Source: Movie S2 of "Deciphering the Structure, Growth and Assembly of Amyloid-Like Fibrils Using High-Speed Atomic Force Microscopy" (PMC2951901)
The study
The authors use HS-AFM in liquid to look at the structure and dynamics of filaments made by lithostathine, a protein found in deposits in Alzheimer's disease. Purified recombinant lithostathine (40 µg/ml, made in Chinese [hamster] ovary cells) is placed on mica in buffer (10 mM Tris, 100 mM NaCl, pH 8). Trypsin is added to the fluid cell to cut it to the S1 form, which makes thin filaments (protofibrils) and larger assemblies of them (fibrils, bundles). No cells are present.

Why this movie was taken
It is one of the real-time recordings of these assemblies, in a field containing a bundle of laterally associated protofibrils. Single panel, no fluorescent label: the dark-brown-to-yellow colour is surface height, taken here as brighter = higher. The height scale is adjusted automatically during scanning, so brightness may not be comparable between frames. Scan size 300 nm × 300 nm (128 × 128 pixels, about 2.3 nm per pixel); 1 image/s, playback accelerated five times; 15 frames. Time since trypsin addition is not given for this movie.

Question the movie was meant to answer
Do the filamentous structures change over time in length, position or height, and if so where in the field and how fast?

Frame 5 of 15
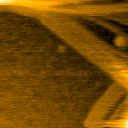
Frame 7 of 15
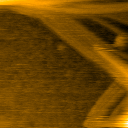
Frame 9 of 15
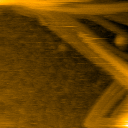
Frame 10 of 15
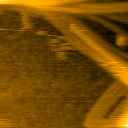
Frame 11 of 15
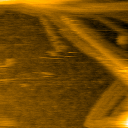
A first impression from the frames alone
A raised strand advances along the bundle, parallel to its axis, at tens of nm per second. Seen: a ridge higher than the neighbouring bundle in the same images lengthens in one direction only. It covers about 180 nm by frame 12, mostly 10-40 nm per frame, and the track behind the front is kept. It never leaves the bundle axis. Inference: the existing protofibrils act as a rail. This could be templated growth of S1 filaments on a bundle (secondary elongation) or a preformed protofibril sliding or zippering in. The speed looks high for subunit addition at about 40 µg/ml, but the strand enters from outside the field, so the mechanism stays open.

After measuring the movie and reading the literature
Protein filament lengthens on top of a bundle
In one recorded event, a thin lithostathine filament lengthens at about 28 nm per second along the top of an existing bundle, which is what the source paper made this movie to show and already reports; whether it grows or slides there is not settled by the movie.

Lithostathine cut to its S1 form builds thin protofibrils that pack into bundles on mica. The first reader saw a raised strand move along one bundle and asked whether it grows there or is slid or zipped into place.

The strand is real, in the one event this movie contains. Measured against the bundle in the same image, its front lies 156, 129, 118, 81, 53, 25 and 6 nm from the upper end in frames 6-12, moving forward in 6 of 6 steps. The speed is 26 nm/s, or about 28 nm/s with scan-line timing. Drift along the bundle is 0.2 nm per frame. The strand is 9-13 nm wide, about one protofibril.

The cause is not settled. The decisive tests, seeing the rear end or removing free protein, cannot be run here. The available one asks whether marks on the strand stay put (growth) or travel with the front (sliding). A first version gave lags close to the front's own steps, as sliding predicts, whereas simulated growth gave almost none. Cutting 19 nm behind the front gave 2 intervals for sliding, 2 for rest and 1 tie. Cutting 30 or 40 nm gave rest in 5 of 5. The moving edge probably misled the first version, but fixed background may equally favour rest, because the bare bundle also matches at rest.

The companion Movie S1 has two fronts on mica, at about 21-22 and 29 nm/s, so the bundle does not clearly speed growth. One of them moves with the slow scan and the S2 front against it, so scan direction is not the driver. A preformed fibril in S1 is laid down between two frames, but that is one case, and Fig. 3B shows slower stacking. End growth remains most likely, at about 65%. A bundle that guides the path fits the one event; a bundle that templates or catalyses growth is untested.

None of this is new. The paper's text and the movie legend both say that Movie S2 shows a protofibril elongating on top of a bundle. Fig. 4 shows a second example with a height profile, Fig. S1 plots distance against time, and the text gives 27-52 nm/s and argues against sliding. Later work reports filaments growing along filaments in hydrophobin RolA and huntingtin, at nanometres per minute.

What this check adds is small: a front trace for this movie, with drift and scan direction excluded, and a note that sliding has not been ruled out in Movie S2.

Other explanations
1. A preformed protofibril slides in from outside the field (about 20%). For: rear end out of view; lags; 2 of 5 intervals at the 19 nm cut. Against: 5 of 5 intervals at the 30 and 40 nm cuts; the authors' independent-growth argument. The S1 side globule stays at rows 38-41 as the tip passes, but it may be stuck to mica.
2. A preformed protofibril zippers down progressively (about 12%). For: streaks near the front in frames 7-9, by eye; Fig. 3B shows two protofibrils stacking progressively over frames 2 s apart, so zippering can be gradual. Against: no free arm seen. In S1 a preformed fibril covers the whole visible length between frames 184 and 185, but that is 1 event and Fig. 3B speaks against making it a rule.
3. Drift, rescaling or scan artefact (under 2%): axial drift 0.2 nm per frame, same-image contrast, direction against the slow scan.
4. A bundle strand pushed upwards (about 1%). The mica-side edge stays at 14.5-16 px in frames 5-9. It is disturbed in frames 10-11 (10-14 px, one outlier of 19.5) and returns in frame 12, after most of the advance. Loose pieces at the left in frames 10-12 look like swept filaments; their origin is untested.

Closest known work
Nearest: PMC2951901 (source; opened): same movie, same event, same reading, similar speed. Left as new: only a front trace for this movie and drift, scan-direction and texture checks.
PMC12912973 (hydrophobin RolA, HS-AFM, 2026; opened, passages read): 'surface-catalyzed elongation', a neighbouring rodlet doubles the rate. Same: growth along a filament. Differs: another protein, side by side, about 8-13 nm/min, a measured rate gain that is not shown for lithostathine.
PMC12203585 (huntingtin exon 1, HS-AFM, 2025; opened, passages read): secondary fibrils nucleate on and elongate along the parent, about 5-6 nm/min for the truncated form. Differs: nucleation on the parent is seen; far slower.
PMC11476711 (Abeta25-35 on mica; not opened, abstract opening): oriented growth guided by the mica lattice.

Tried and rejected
- Whole-frame and corner registration gave almost no shift because straight edges dominate it; two globules were used.
- Global-step front fit failed in several frames; replaced by the local fit.
- First texture test gave sliding-like lags, and its S1 version gave long lags in frames 9-12 but rest in 13-14, with the filament end inside the filter. My earlier label 'uninformative' was too mild. The repeat with simulations depends on how much strand behind the front is cut: mixed at 19 nm, rest at 30 and 40 nm. Its controls are imperfect: with the front at rest, r at zero lag was 0.32 and 0.26, and one of those two pairs peaked at 33 nm; simulated sliding was detected in only 27-99% of trials.
- 'Preformed stacking is always instantaneous' was dropped: Fig. 3B speaks against it.
- The S1 vertical front (21-22 nm/s) is below the paper's 27-52 nm/s.
- Streaks near the front were judged by eye only.

